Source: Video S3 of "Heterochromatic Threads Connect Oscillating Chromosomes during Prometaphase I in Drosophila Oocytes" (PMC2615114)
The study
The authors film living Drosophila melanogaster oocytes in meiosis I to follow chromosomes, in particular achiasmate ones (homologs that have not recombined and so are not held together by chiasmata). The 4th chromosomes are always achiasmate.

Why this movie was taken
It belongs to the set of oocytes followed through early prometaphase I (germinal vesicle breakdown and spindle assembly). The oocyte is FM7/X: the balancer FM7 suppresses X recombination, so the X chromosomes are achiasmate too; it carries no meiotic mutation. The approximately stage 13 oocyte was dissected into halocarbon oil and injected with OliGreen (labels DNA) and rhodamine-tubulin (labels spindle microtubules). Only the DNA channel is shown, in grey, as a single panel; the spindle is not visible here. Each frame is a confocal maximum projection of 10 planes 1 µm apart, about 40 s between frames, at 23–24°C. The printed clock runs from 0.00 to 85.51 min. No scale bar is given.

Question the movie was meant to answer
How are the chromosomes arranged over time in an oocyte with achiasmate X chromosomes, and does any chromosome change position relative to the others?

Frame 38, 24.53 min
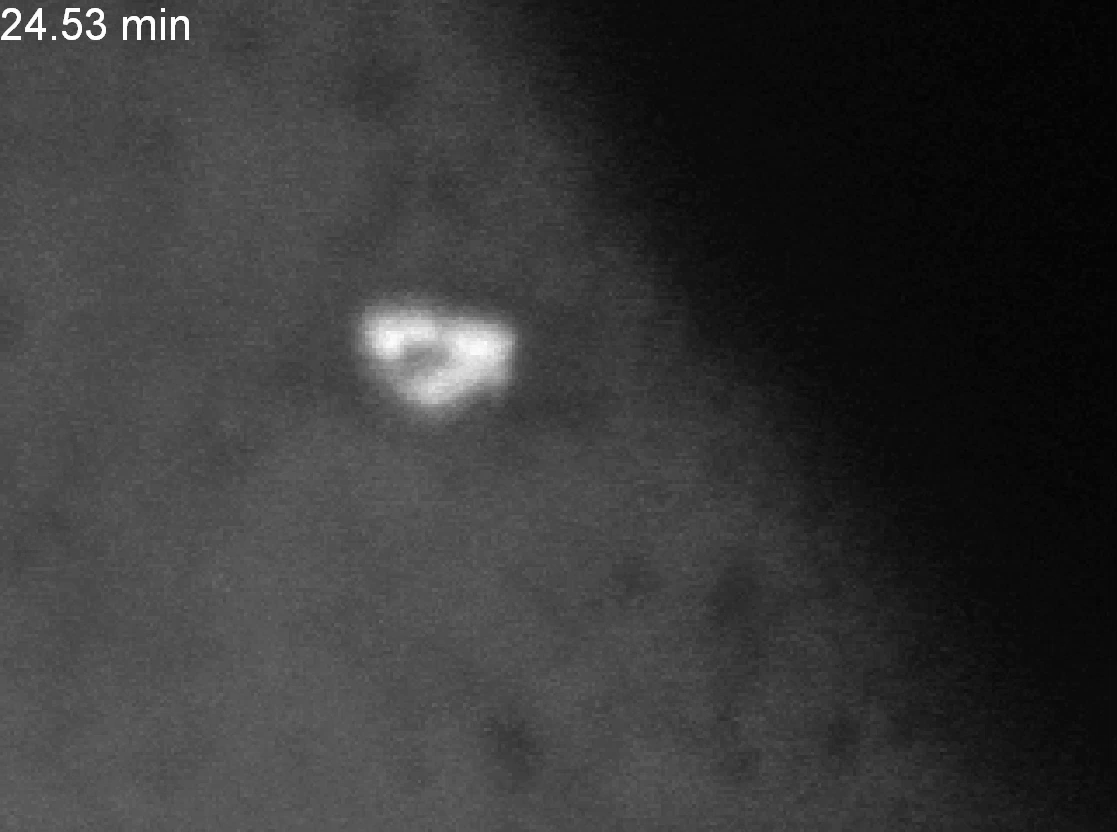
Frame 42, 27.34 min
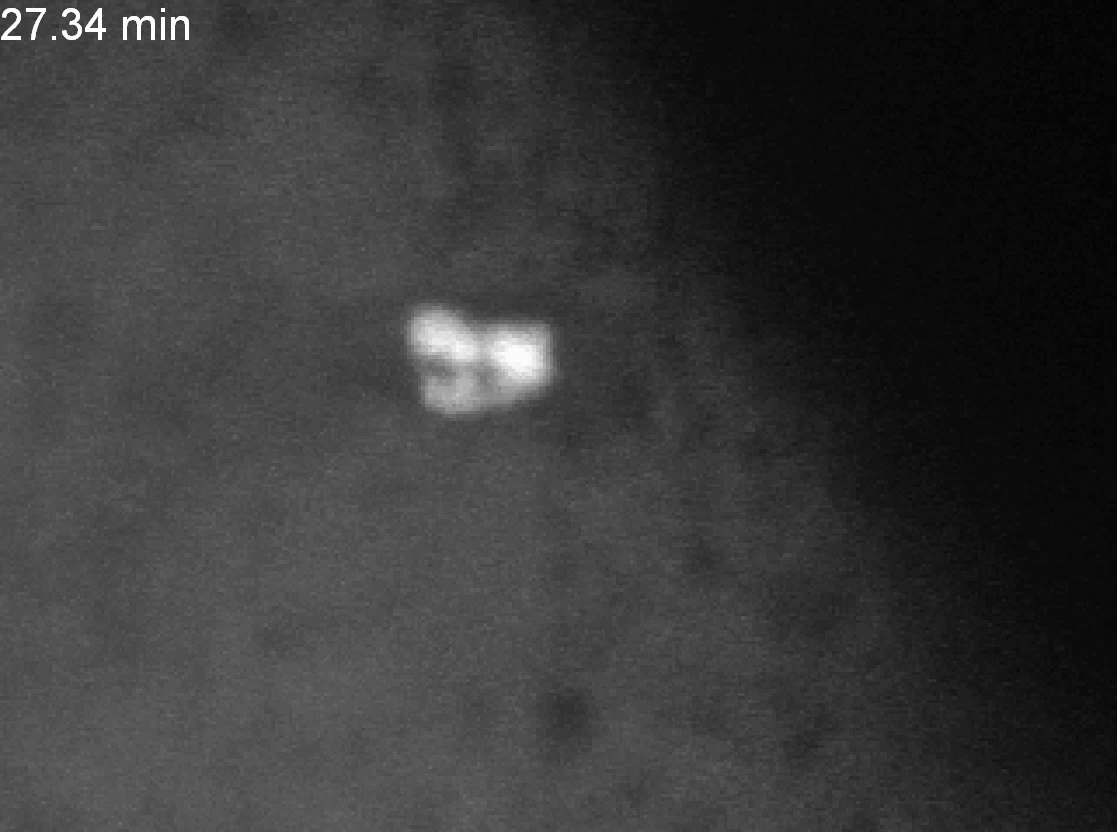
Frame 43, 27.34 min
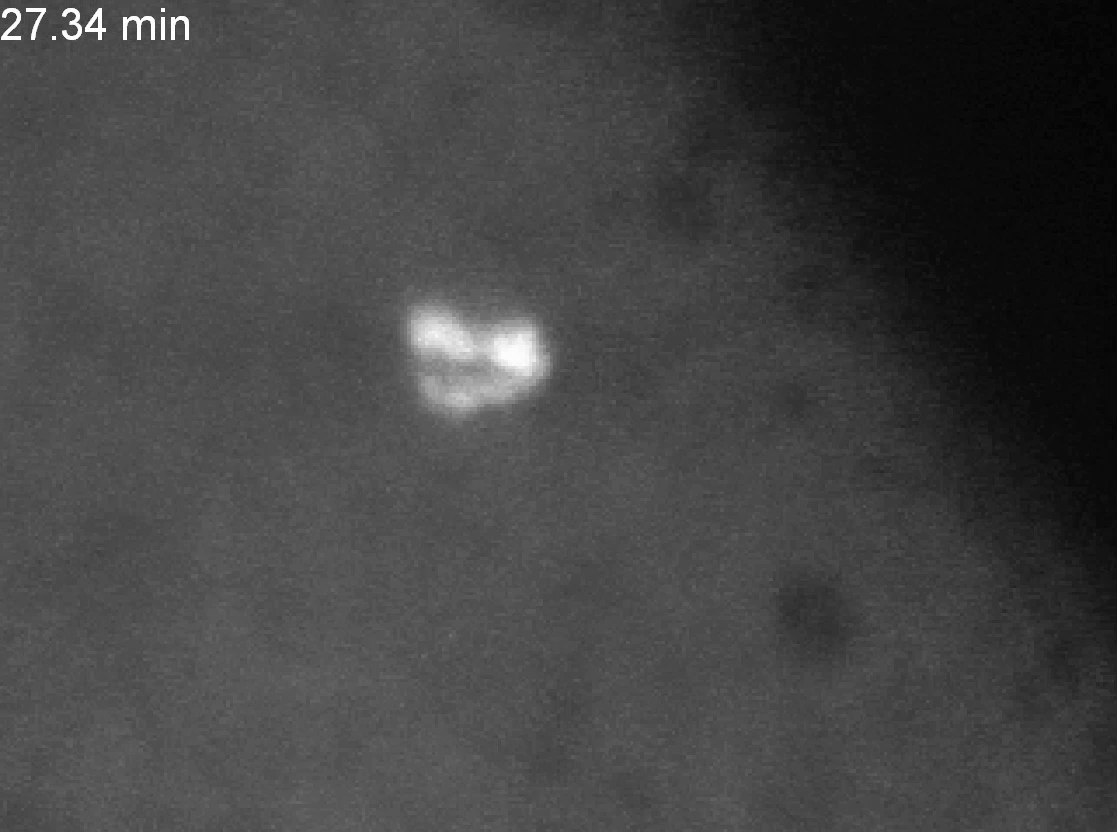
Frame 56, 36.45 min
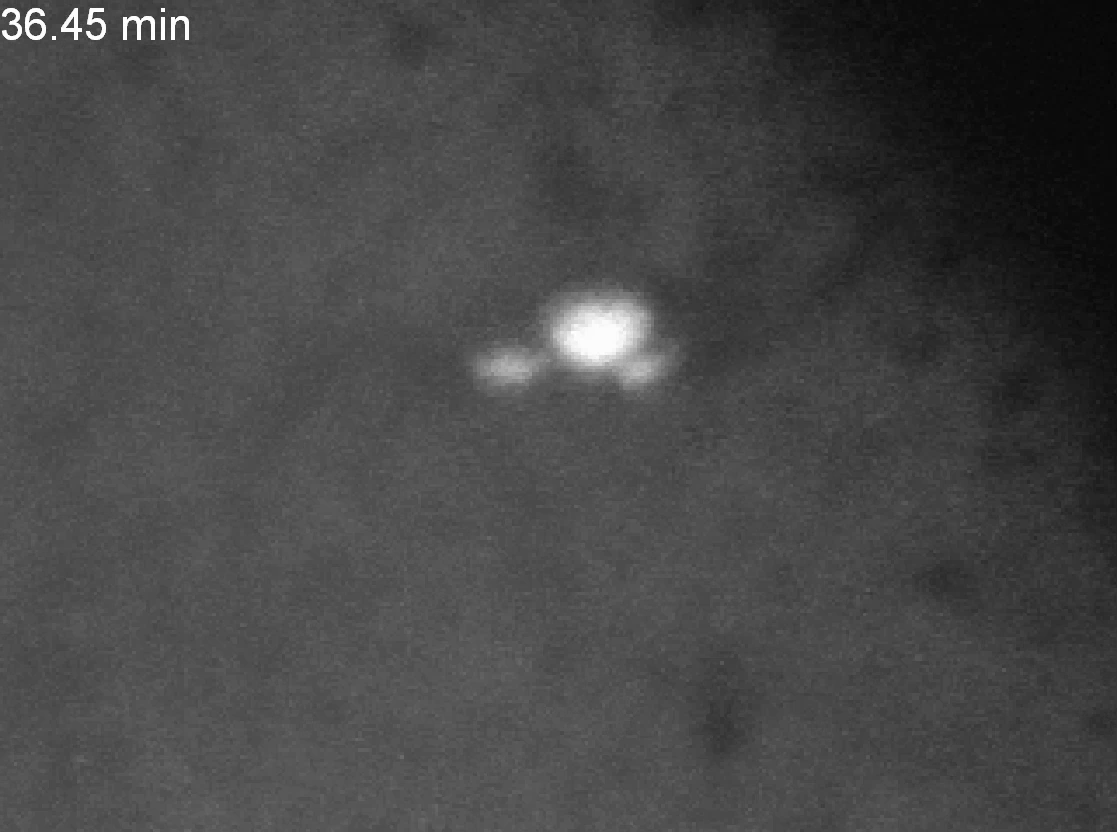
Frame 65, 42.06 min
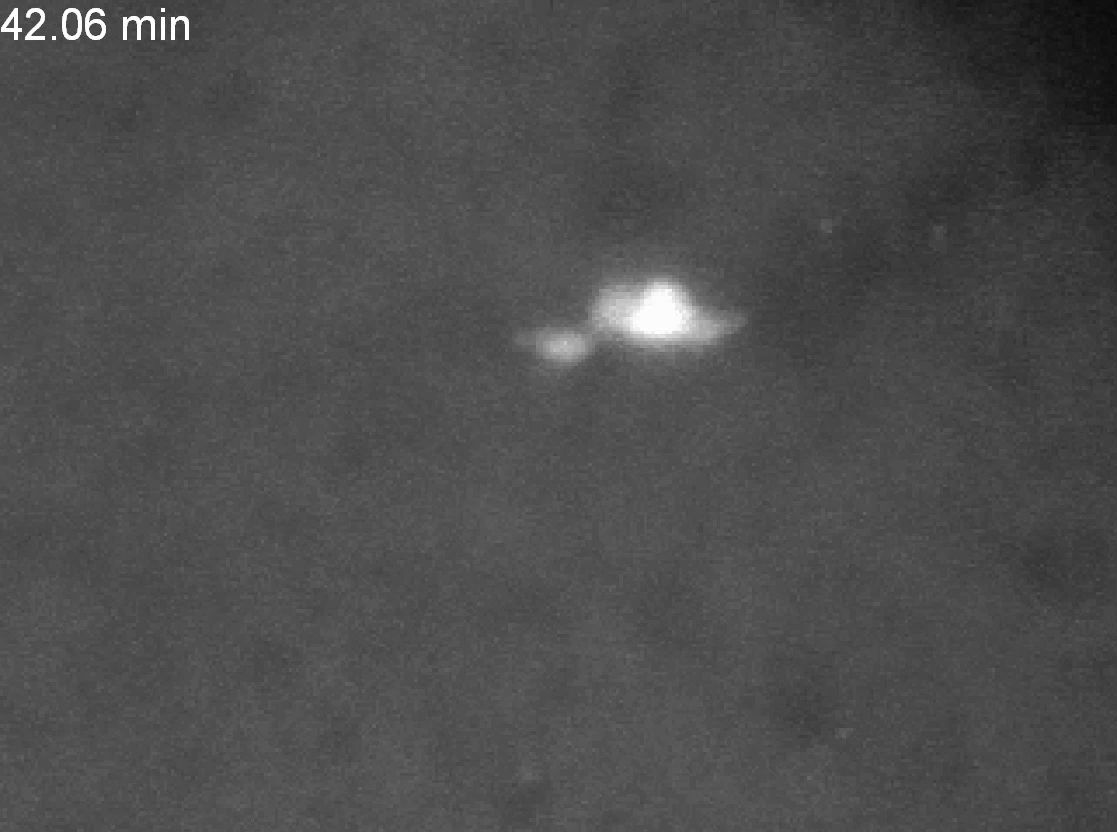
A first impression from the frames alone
The probable X pair is first a continuous stretched band along the spindle axis that parts in its middle. Seen: from about 25 to 28 min a smooth, dimmer curved band spans the full length of the DNA beside the brighter chromosomes. By 30.9 min it has a cleft near its middle, and by 33 min two small bodies have replaced it. Inference: X and FM7 may have been bi-oriented and held together under tension for several minutes without a chiasma, then parted when heterochromatic pairing gave way. This would time how long the non-chiasmate link resists pulling after bipolarity at about 24.5 min. Alternatively, two bodies lying end to end simply became resolved.

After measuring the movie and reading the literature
Uncrossed X pair seen lengthwise before moving apart
In one living fly egg cell, the probable X chromosome pair lies along the spindle as a faint band that opens in its middle over about two to four minutes, shortly before its two halves leave the other chromosomes; whether it was under tension, or a bond broke, is untested.

The tests that would settle this, tagged X heterochromatin and centromeres and a change in tension, cannot be run on this movie. What follows rests on one event in one oocyte.

Homologous chromosomes that have not crossed over lack the bond that normally resists the spindle. In fly oocytes paired heterochromatin is thought to substitute. The reader proposed that this oocyte shows that link stretched, then giving way.

The structure is real, but cleanly visible more briefly than stated. In frames 43-46 (27.3-29.4 min) a dim band runs parallel to the spindle beside the brighter chromosomes. Its centre is 10-24% dimmer than its flanks; the dip deepens to 36, 61 and 86% at frames 47, 48 and 51, with a small reversal at 49. The gap widens from 18 to 51 pixels by frame 52. Its halves can be followed to the bodies flanking the mass from frame 54. One holds about 11% of the DNA signal, right for one X, and the authors call these bodies Xs. Bi-orientation is inferred.

Could two separate bodies merely have blurred together? Two copies of the later body, placed end to end, with so shallow a dip would be clearly shorter than the real band; at its length of about 140 pixels the dip would be 83-100%. So chromatin spanned the middle, or each half was longer then. That favours a continuous or extended pair over simple blur, and it overturns my own earlier length argument. It does not show pulling: condensation, rounding or tilt would also shorten the halves.

Several results count against a dated break. Frame 42 has a 41% dip, but frame 43, at the same printed time after a restart, has 21%. The bright chromosomes open and close a gap in the same minutes, so the mass was turning or rearranging. The band does not lengthen progressively, and the apparent recoil depends on the cut and is shared by the whole mass. The starting clock is also wrong: opposed spindle tapers exist by 12.6-13.3 min, matching the paper's 22 minutes to exit, although one pole focuses later.

None of 4 other oocytes opened shows the step, and only one was a fair test. The authors saw both Xs move out to opposite sides in 1 of 17.

The paper already reports the exit and return and states that heterochromatic pairing is released in early prometaphase; Top2 knockdown blocks separation of X heterochromatin. What remains new is one live view of the opening itself. Its cause is untested.

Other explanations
(a) Two Xs already parted, merged by blur and the 10 µm projection, later resolved by turning. For: f42 dip; f42/f43 disagreement at one printed time; transient gap in the bright chromosomes. Against: the blur test fails if they were as compact as later; the gap widens and the bodies then move out. A version with longer or tilted bodies already apart is not excluded. 0.25. 
(b) Pair under tension, then released with recoil. For: band longer than the later bodies; segment lengths drop from 141 px (f46) to 60 + 52 (f48); outer length dips 145 to 129 px. Against: whole-mass length falls at the same time, 161 to 147 px; the size of the outer dip depends on the cut (148 to 135 px at 35 grey levels, and no clean trend at 60); no progressive elongation. Shortening may be condensation, rounding or tilt. 0.2. 
(c) The band is an autosome arm and the Xs lie elsewhere. Against: tracking. 0.08. 
(d) Bleaching, display or focus artefact alone. Against: total signal 1.18-1.22e6 in f43-51, few saturated pixels. 0.02. 
(e) The pair stays joined by a thread too thin to see. Not testable; the paper shows such threads in fixed oocytes. Compatible with the best reading. 
Rivals (b) and (e) overlap with the best reading, so these do not sum to 1.

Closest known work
Nearest: PMC2615114 (source; opened in part). Same: this oocyte, Xs moving out and back, release of heterochromatic pairing, threads. Different: the band opening at 27-33 min is not described in what I read. 
PMC4207608 (opened, passages). Same: X heterochromatin must separate after bipolar spindle formation. 79/82 Top2 knockdown oocytes leave the 359-bp X region unseparated, and heterochromatin is stretched poleward. Different: fixed FISH in a knockdown, and live knockdown oocytes whose achiasmate chromosomes stay with the mass. 
PMC2631148 (opened, commentary): proposes tension-bearing threads; no timing. 
PMC4321026 (opened, passages): aberrant chromosomes out on the spindle, mostly fixed. 
PMC7202005 (opened, passages): fixed dot-chromosome distances. 
PMC3154956, PMC4608789: search hits only, not opened. 
Left as new: one live time course of the probable X pair opening lengthwise before exit.

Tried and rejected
Lower-edge column average: mixed in bright chromosomes; replaced by hull-edge profile. Strip DNA fraction (0.24-0.48): contaminated, not used. Segmentation of the right-hand body: it touches the mass in every frame tried, so only the left body was weighed. My first length comparison (band against 58-65 px second-moment axes) mixed two measures and suggested that two bodies fill the band; at one common cut each body is only 48-54 px, so that argument is withdrawn. Recoil from outer length: depends on cut and shared by the whole mass. The blur test uses only the left body in three frames and gives non-monotonic dips at close spacing (f55, f59). S6: no comparable band resolved. Six searches found no paper that, from title or abstract, times this step live.

